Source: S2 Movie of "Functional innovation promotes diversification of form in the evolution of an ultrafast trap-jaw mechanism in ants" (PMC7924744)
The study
The authors compare mandible form and function across this ant genus using a phylogeny, X-ray microtomography and high-speed video. Species are sorted by anatomy into gripping forms (GRP) and forms whose labrum and basal mandibular processes can form a latch (trap-jaw; long-mandibled ones are L-TRAP).

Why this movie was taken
It gives example strikes from the kinematic measurements. No stain or fluorescent marker; greyscale video of live workers. Two clips, apparently one after the other. First, S. ohioensis (Nearctic, GRP), held with forceps by the thorax or a hind leg and touched with a 0.55 mm pin on the inner mandibles or labrum; the labrum lies at the end of the pin, between the mandibles. Filmed at 2,500 fps (0.4 ms per recorded frame), played at 5 fps. Then S. elongata (Neotropical, L-TRAP), fixed to a paper point, backlit and stimulated with blown air. Filmed at 480,000 fps (about 2 µs per recorded frame), played at 30 fps. The clips therefore have different time scales, and file frames may repeat. No scale bar is given.

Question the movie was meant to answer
How do the mandibles move during a strike in each species, and what does the labrum do in the gripping species?

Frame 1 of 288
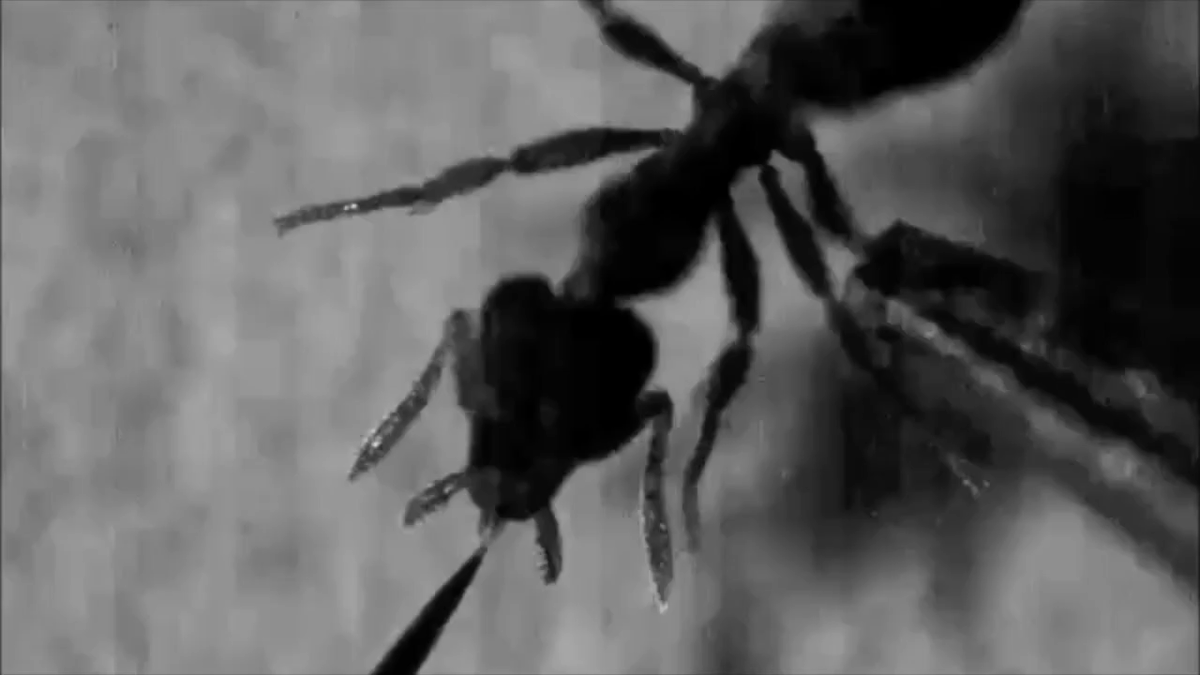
The system is the jaw apparatus of a live *Strumigenys ohioensis* worker: two short, toothed mandibles hinged at the front of the head, the muscles inside the head capsule that open and close them, and the labrum, a movable plate between their bases. In gripping ants generally, large closer muscles pull each mandible inward through a cuticular tendon, so bite speed is limited by how fast the muscle can shorten. In trap-jaw *Strumigenys*, by contrast, the labrum can block the mandible bases while the closer muscles load elastic structures, and its withdrawal releases the strike. This species is classed as gripping, so the test is whether touch alone brings the jaws together, how fast, and what the labrum does without acting as a latch.

The ant is now poised before the bite. Both mandibles are spread wide with their toothed inner margins exposed, the antennae are held clear at the sides of the head, and the forceps appear to hold a leg. The pin tip reaches a slender, pale projection between the mandibles, which is probably the extended labrum. Touch-sensitive hairs there or on the mandibles probably trigger closure, but a single frame cannot show whether the stimulus has already registered or whether the closer muscles are tensed.

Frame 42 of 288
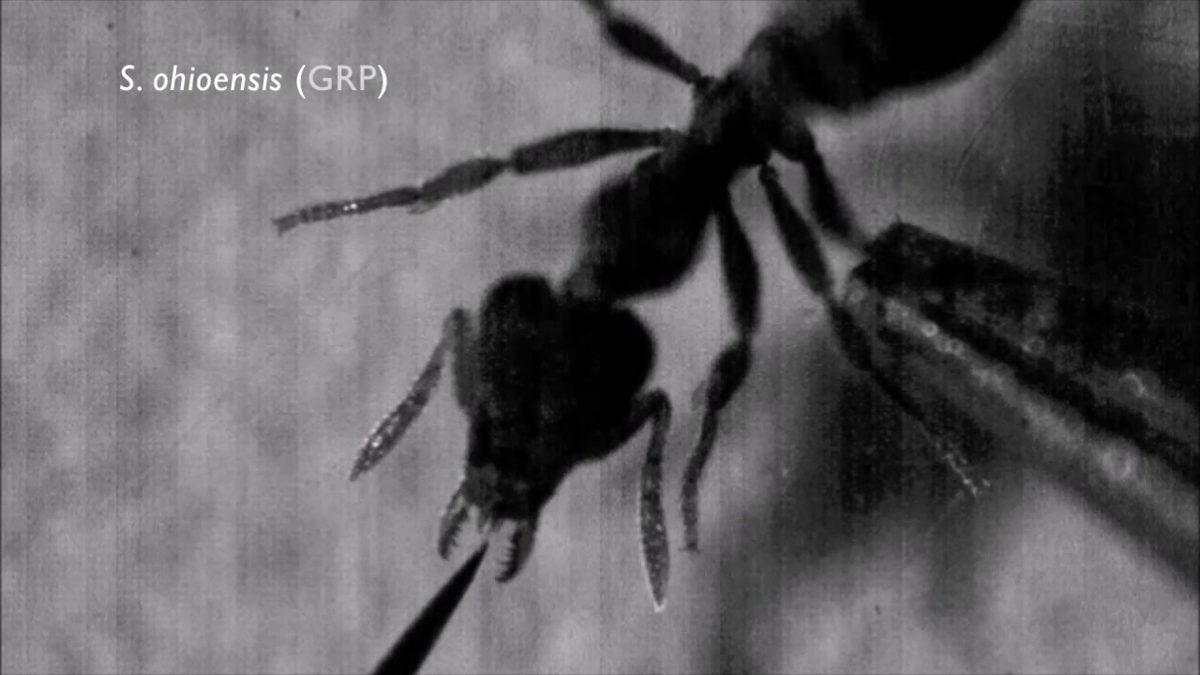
The closer muscles are now pulling both mandibles inward, so the bite has begun. The toothed blades swing from widely splayed to nearly parallel around the pin while the head, antennae and legs hold still, which means the blades are rotating at their own hinges and the head is not lunging. After about 0.4 ms without movement one mandible sets off first and then keeps a fairly steady pace; the other starts slower and speeds up until roughly 2 ms. The interval lasts 2.8 ms.

That gradual start fits muscle force rising and driving the jaws directly, rather than stored energy suddenly let go, although outlines alone cannot exclude some elastic help. The labrum now shows as a pale plate ending in two lobes. It keeps its full length against the pin while the blades cover the first half of this swing, then shortens by roughly a third and uncovers the pin tip, although the pin does not move. The labrum is therefore probably folding back out of the way. Because the jaws were already closing before it withdrew, its withdrawal did not release them, so it is not acting as a releasing latch here. Whether its own muscles fold it or the closing blades push it cannot be seen, and a role as touch probe is a guess.

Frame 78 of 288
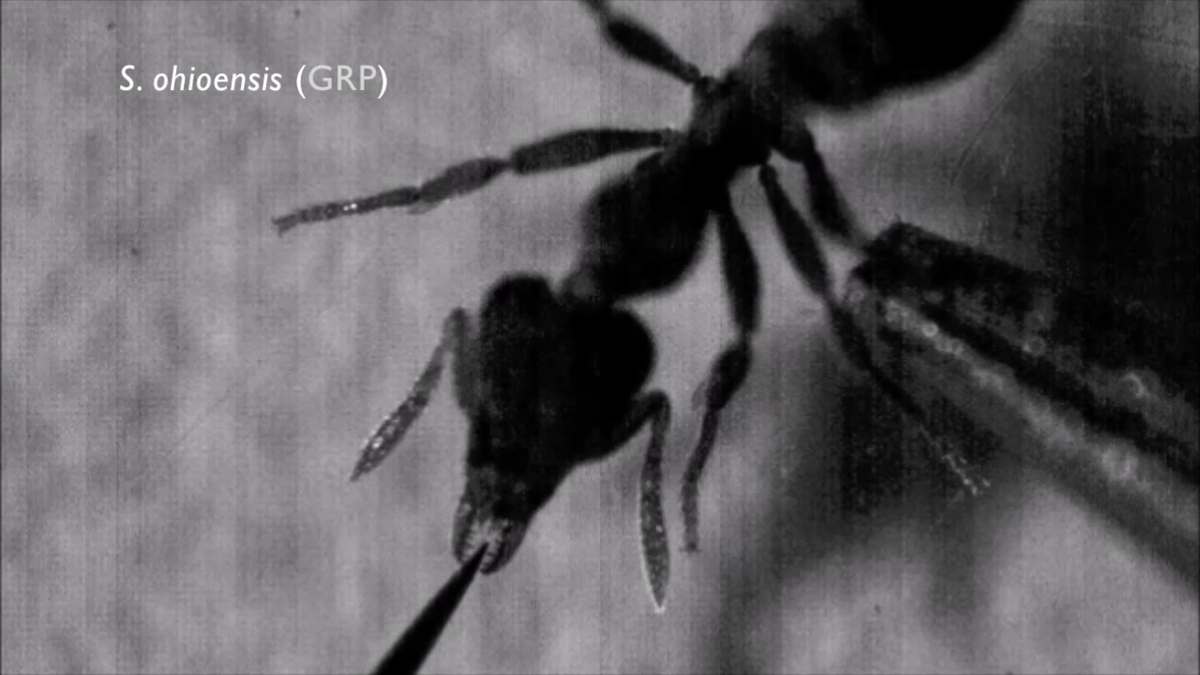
The closer muscles finish the bite, and the jaws end up gripping the pin. Both mandibles keep rotating inward for about two-thirds of the interval, roughly 1.6 ms, slowing over the last steps until their toothed margins flank the pin tip. They then nearly stop for the remaining 0.8 ms. From first movement the whole bite takes about 4 ms.

The blades slow as their tips reach the pin, so the stop is probably mechanical, with the pin blocking them while the muscles keep pulling. The jaws do not visibly rebound and the head does not recoil, which fits a sustained grip more than a brief blow, although a still posture cannot reveal force. Inward-facing teeth would help hold small, slippery prey.

The labrum finishes withdrawing while the teeth come in: its two lobes shrink to roughly half their starting length and leave the pin tip bare between the jaws. Folding it back would clear the space for the teeth to meet on prey. It may hinge down and away from view rather than pull straight back, since only its outline is seen.

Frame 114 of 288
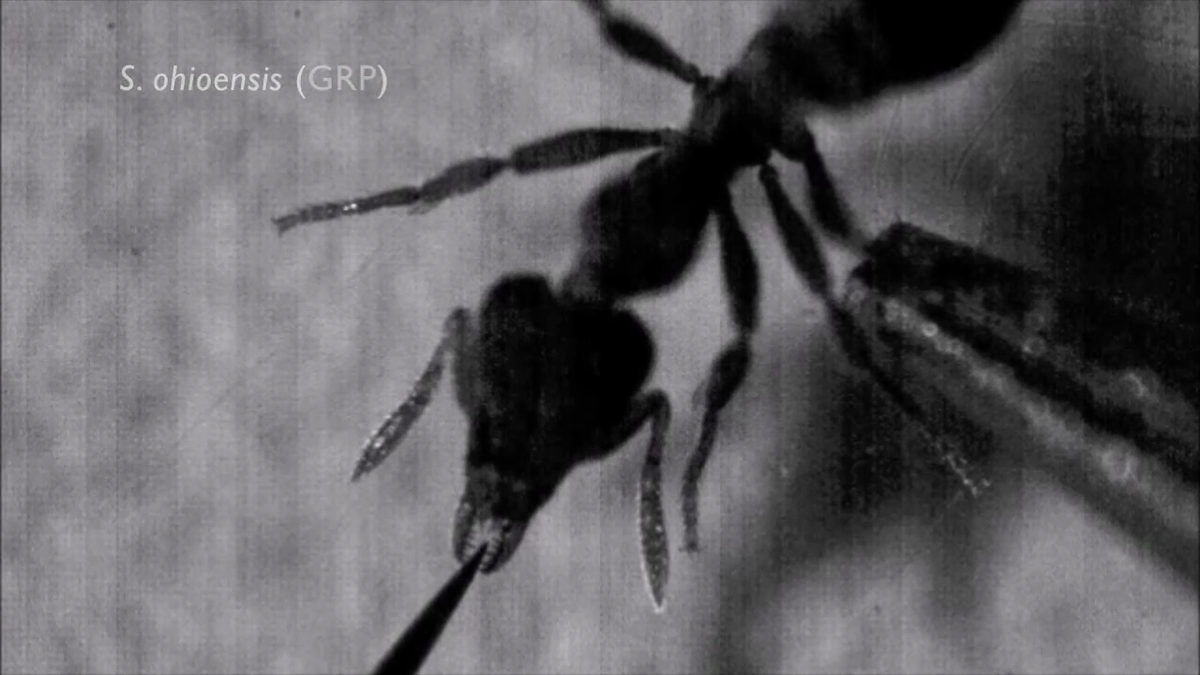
The ant keeps its jaws closed on the pin: the toothed margins still flank the tip, and neither mandible reopens or slips. This adds 2.4 ms to the earlier 0.8 ms, so the jaws have stayed shut for about 3.2 ms, nearly as long as the 4 ms they took to close.

Both blades creep inward by only 1–2° at most while the head and pin stay put, a movement close to the limit of what the images resolve. A slight tightening would fit closer muscles still pressing the blades against an obstacle. It is weak evidence for an actively maintained grip, however, because insect muscles usually take longer than this to relax, and the jaws might stay shut even if their motor neurons had stopped firing. The still antennae and legs likewise say little, since a few milliseconds is short for a further reflex. The labrum stays short between the teeth and does not extend again.

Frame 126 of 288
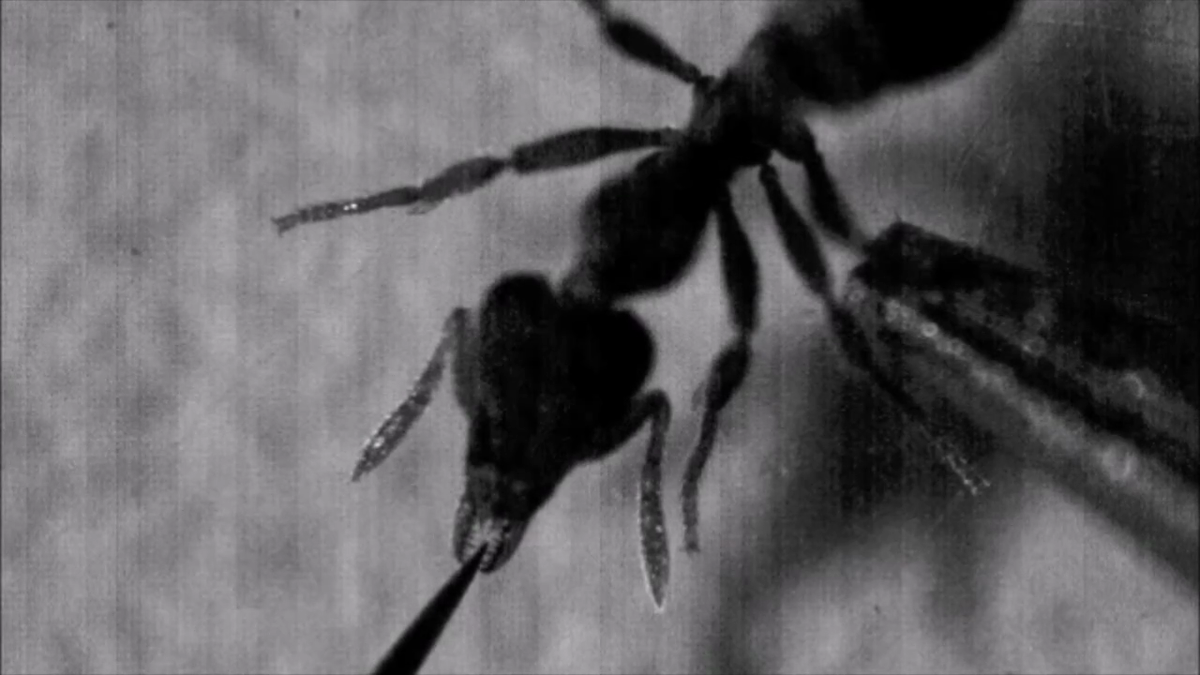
The ant still holds the pin, and its jaw apparatus does not visibly change: both mandibles keep their toothed margins against the tip, without reopening, slipping or closing further. This adds 0.8 ms, so the hold has now lasted about 4 ms, as long as the closure itself.

The bite has therefore ended in a stable grip, which fits closer muscles still pressing the blades against the pin, though residual muscle tension or friction could hold the same posture. The labrum stays withdrawn between the teeth. With no reopening recorded, this strike cannot show how the ant releases its grip or extends the labrum again.

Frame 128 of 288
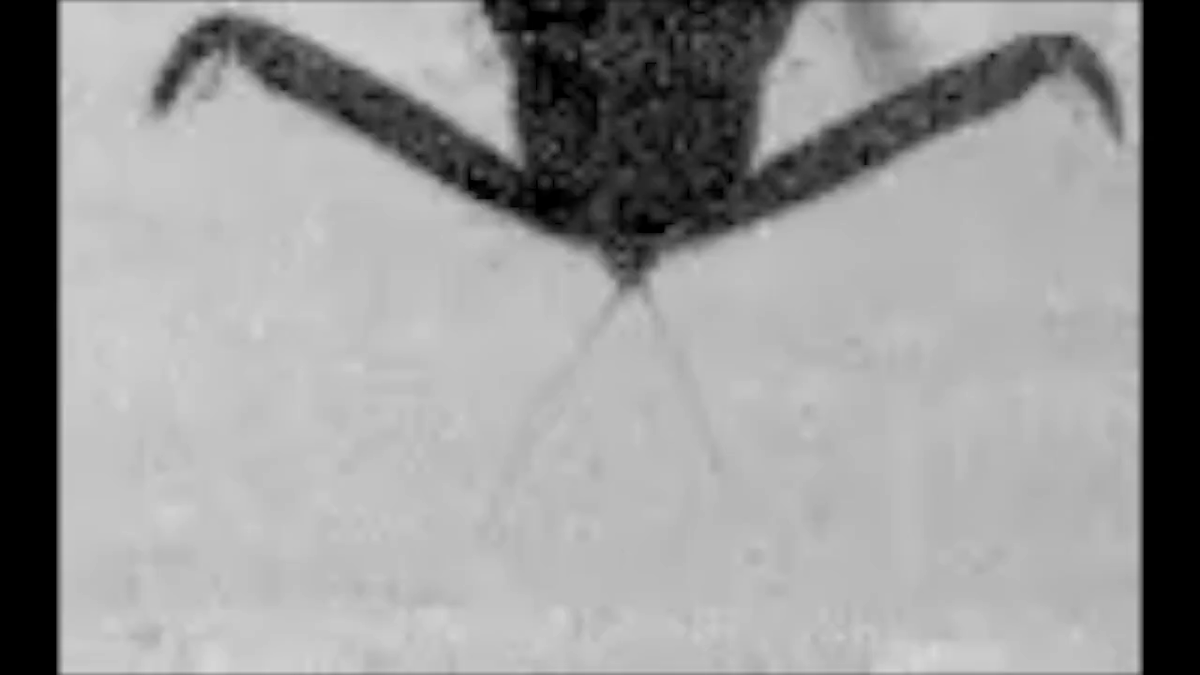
The subject is now a different worker, the trap-jaw *S. elongata*, so the change from the last frame is not movement by the gripping ant. Its two long, slender mandibles are cocked far open, each swept back past the sideways position to give a gape of roughly 240°, with the hooked tips facing forward. That gives the tips a much longer arc to accelerate through than the short jaws of *S. ohioensis*.

A small wedge, probably the labrum, projects between the mandible bases and appears to carry two long, fine, diverging hairs. In trap-jaw *Strumigenys*, such hairs act as triggers, and the labrum blocks the basal mandibular processes while closer muscles load elastic structures. This ant is probably latched and loaded, but the backlit silhouette hides the latch and muscle tension. A single still image cannot show whether the air puff has registered. Each recorded frame now spans about 2 µs, 200-fold finer than before.

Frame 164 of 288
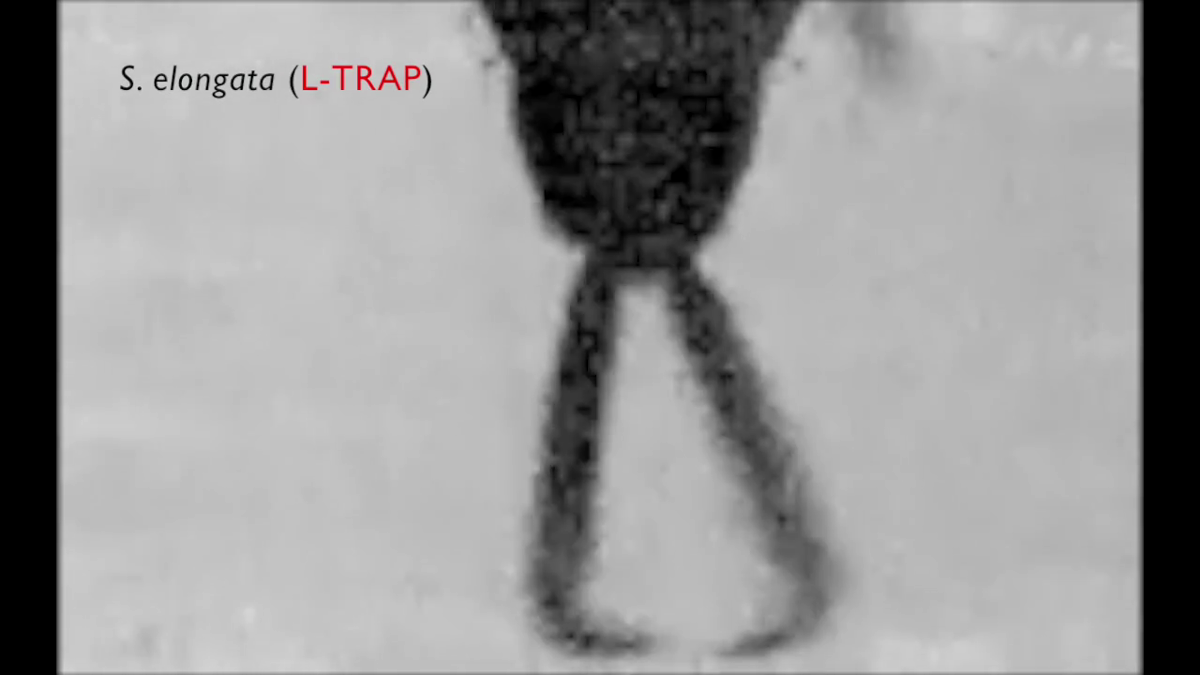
The trap-jaw ant fires: after staying cocked for a little over a third of the interval, both mandibles swing forward at their hinges while the head holds still. They creep at first, then gain speed almost until they meet, each reaching about 15° per recorded frame, or some 7 million degrees per second. They go from cocked to closed in about 42 µs, nearly 100-fold quicker than the *S. ohioensis* bite. Muscle cannot contract that fast, so the blades are almost certainly driven by recoil of cuticle that the closer muscles loaded beforehand. Speed that keeps rising late in the swing suggests the recoil is still driving them. The two sides stay within about 3° of each other, so they were released together.

Closure ends abruptly: the blades stop within a frame or two, nearly parallel with their tips together, and are already springing open again by the end of the interval, one faster than the other. So sudden a reversal suggests a collision between them or a stop at the hinges.

The wedge, probably the labrum, keeps its tip in the same place through three-quarters of the swing, until the converging mandible bases hide it. It therefore does not visibly withdraw to release the blades. A small tilt toward or away from the camera could go unseen, and its long hairs do fade from view mid-swing, perhaps from such a tilt or just from poor contrast.

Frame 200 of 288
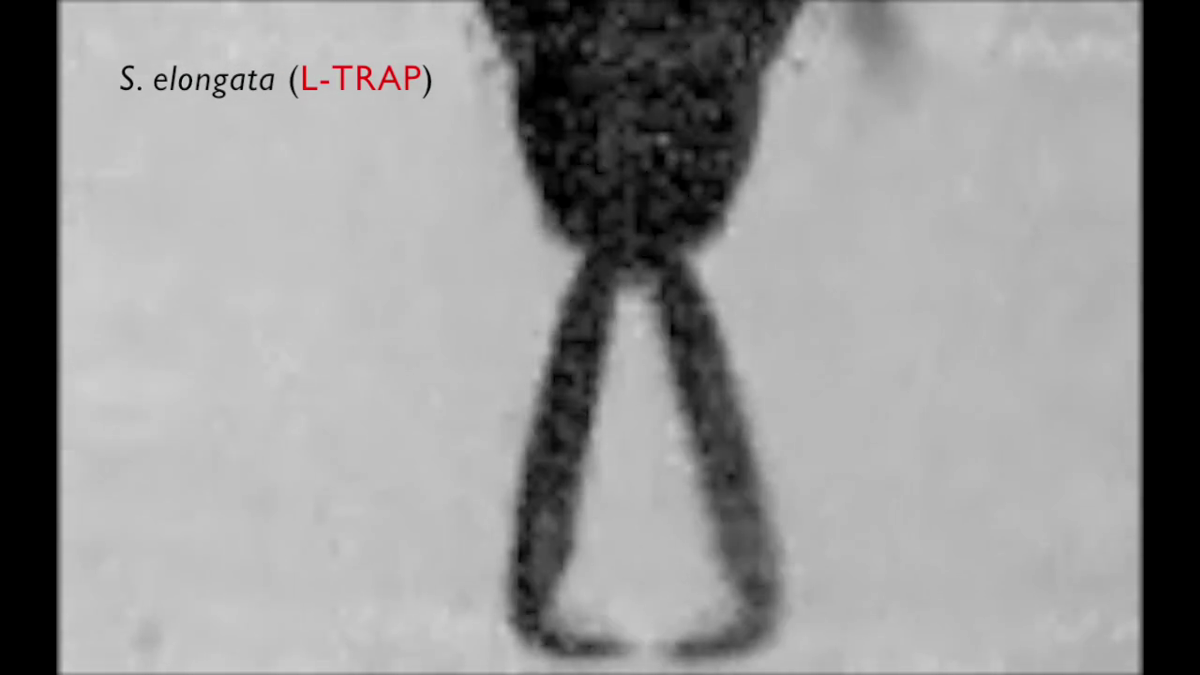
The strike turns into a damped rebound, because the mandibles still carry kinetic energy and there is no prey to absorb it. Already reopening, they swing out to a gape of roughly 80°, close again until nearly parallel with their tips crossing, reopen to just over 50°, and are closing once more. All this takes 75 µs, far too fast for alternating opener and closer muscle contractions. The blades turn around smoothly at each outward peak, as if elastic tendons or cuticle, perhaps with tensed closer muscles, were pulling them back. The smaller second reopening shows energy being lost.

The sides, matched during the strike, now differ: one blade swings out to about 45–50° and the other to about 30°, and on the next closure the wider-swinging one carries past the midline. Once free of the shared release, the two sides are evidently only loosely coupled.

A short wedge, probably the labrum, is visible again whenever the jaws part, with its tip where it was before firing. Its absence at closure was therefore mainly concealment by the mandible bases. It does not visibly block them again.

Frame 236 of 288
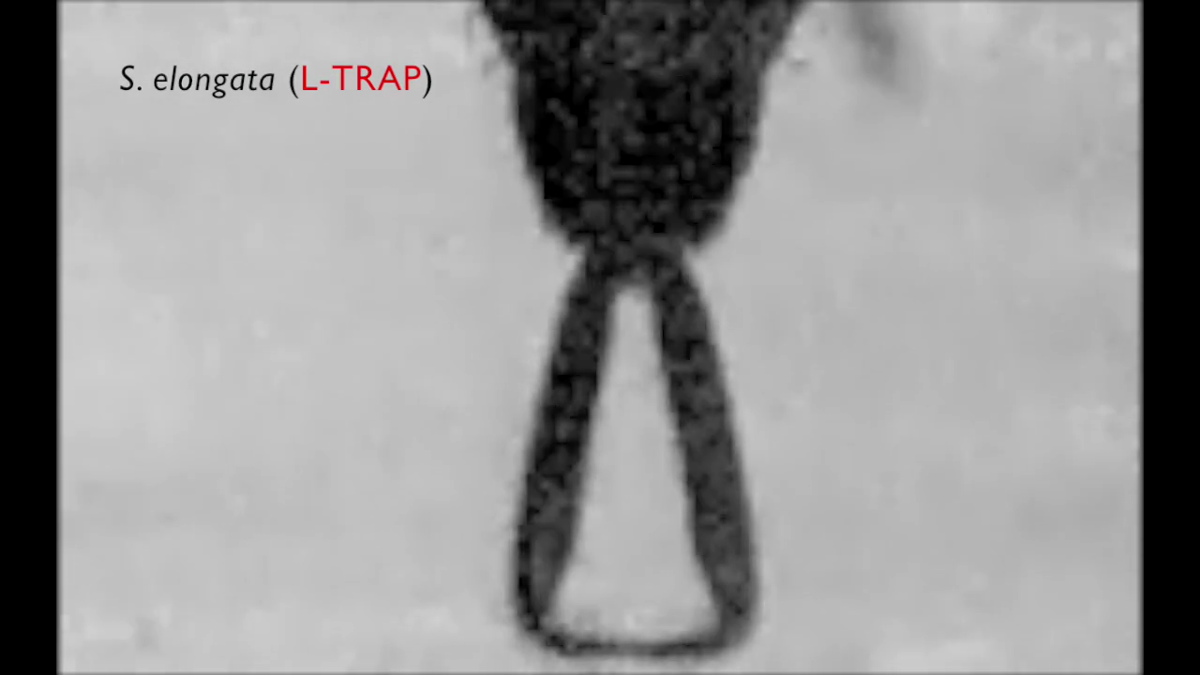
The unspent strike energy is draining away, and the mandibles settle towards a nearly closed posture with their inturned tips meeting. They close to a narrow gap, reopen to a gape of roughly 30–35°, close to about 15°, then part only slightly, to about 20°. The outward swings have thus shrunk from about 80° to just over 50° and now to about 33°. This takes 75 µs, so changes in muscle activation cannot be driving each swing. Losses in cuticle, hinges, muscle and air probably damp it, in unknown proportions.

The last closure turns back at a wider gape than the one before. That suggests the hinge, tendon and tensed muscle act like a spring around a partly closed position, so the later turnarounds need no hard stop, unlike the abrupt end of the first closure. Contact between the tips may still contribute. The two blades are now out of step: one reopens while the other is still moving inward, and reaches its outward peak several frames earlier, so coupling stays loose. The short wedge, probably the labrum, is barely separable from the mandible bases at this narrow gape, and nothing shows it relatching them.

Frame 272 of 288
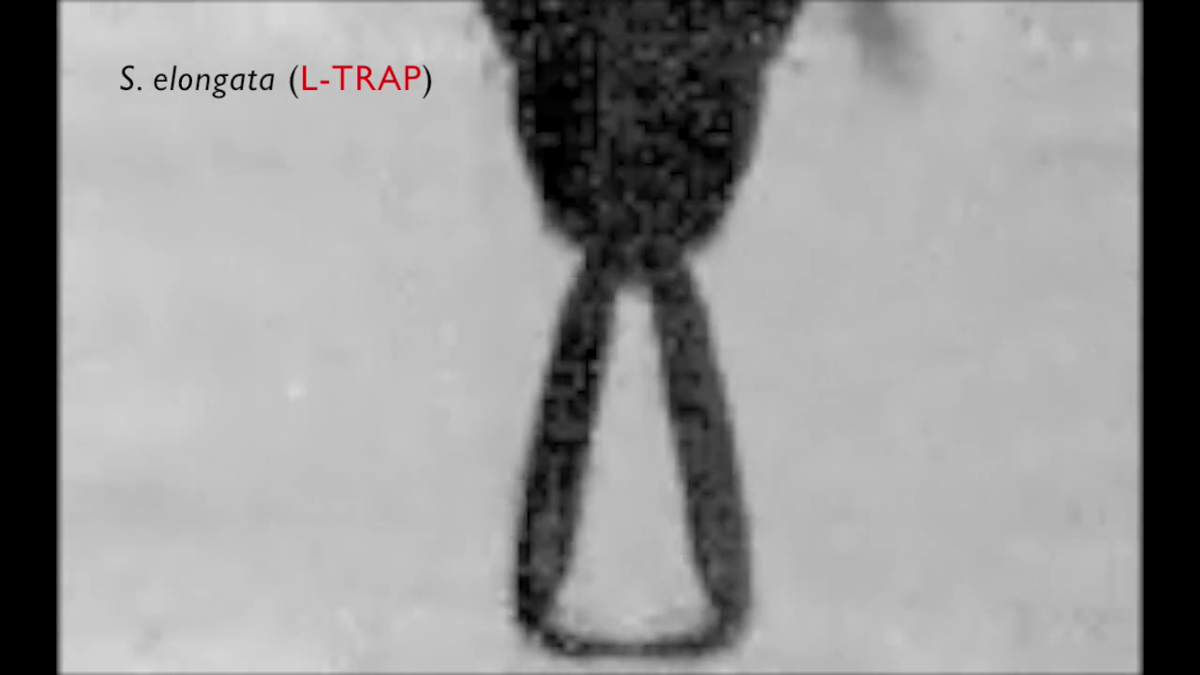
The trap-jaw ant's mandibles spend nearly the last of their strike energy in one small swing. They open to about 25°, enough to part the tips, then close to just under 20° with the inturned tips meeting again. The earlier 20° was therefore a point partway through this outward swing, not its peak. One blade makes almost all of the movement while the other stays nearly still, again showing loose coupling between the sides.

Opening and closing again take about 50 µs. In the final 25 µs the moving blade only creeps outward by about 1°. The jaws are thus nearly settled about a quarter of a millisecond after release. The almost steady gape probably reflects tip contact or a balance between elastic cuticle and residual closer-muscle tension; a silhouette cannot separate these.

The labrum cannot be told apart cleanly from the mandible bases at this gape, and nothing suggests relatching. Recocking would require the opener muscles to swing the blades back, which probably takes far longer than this recording.

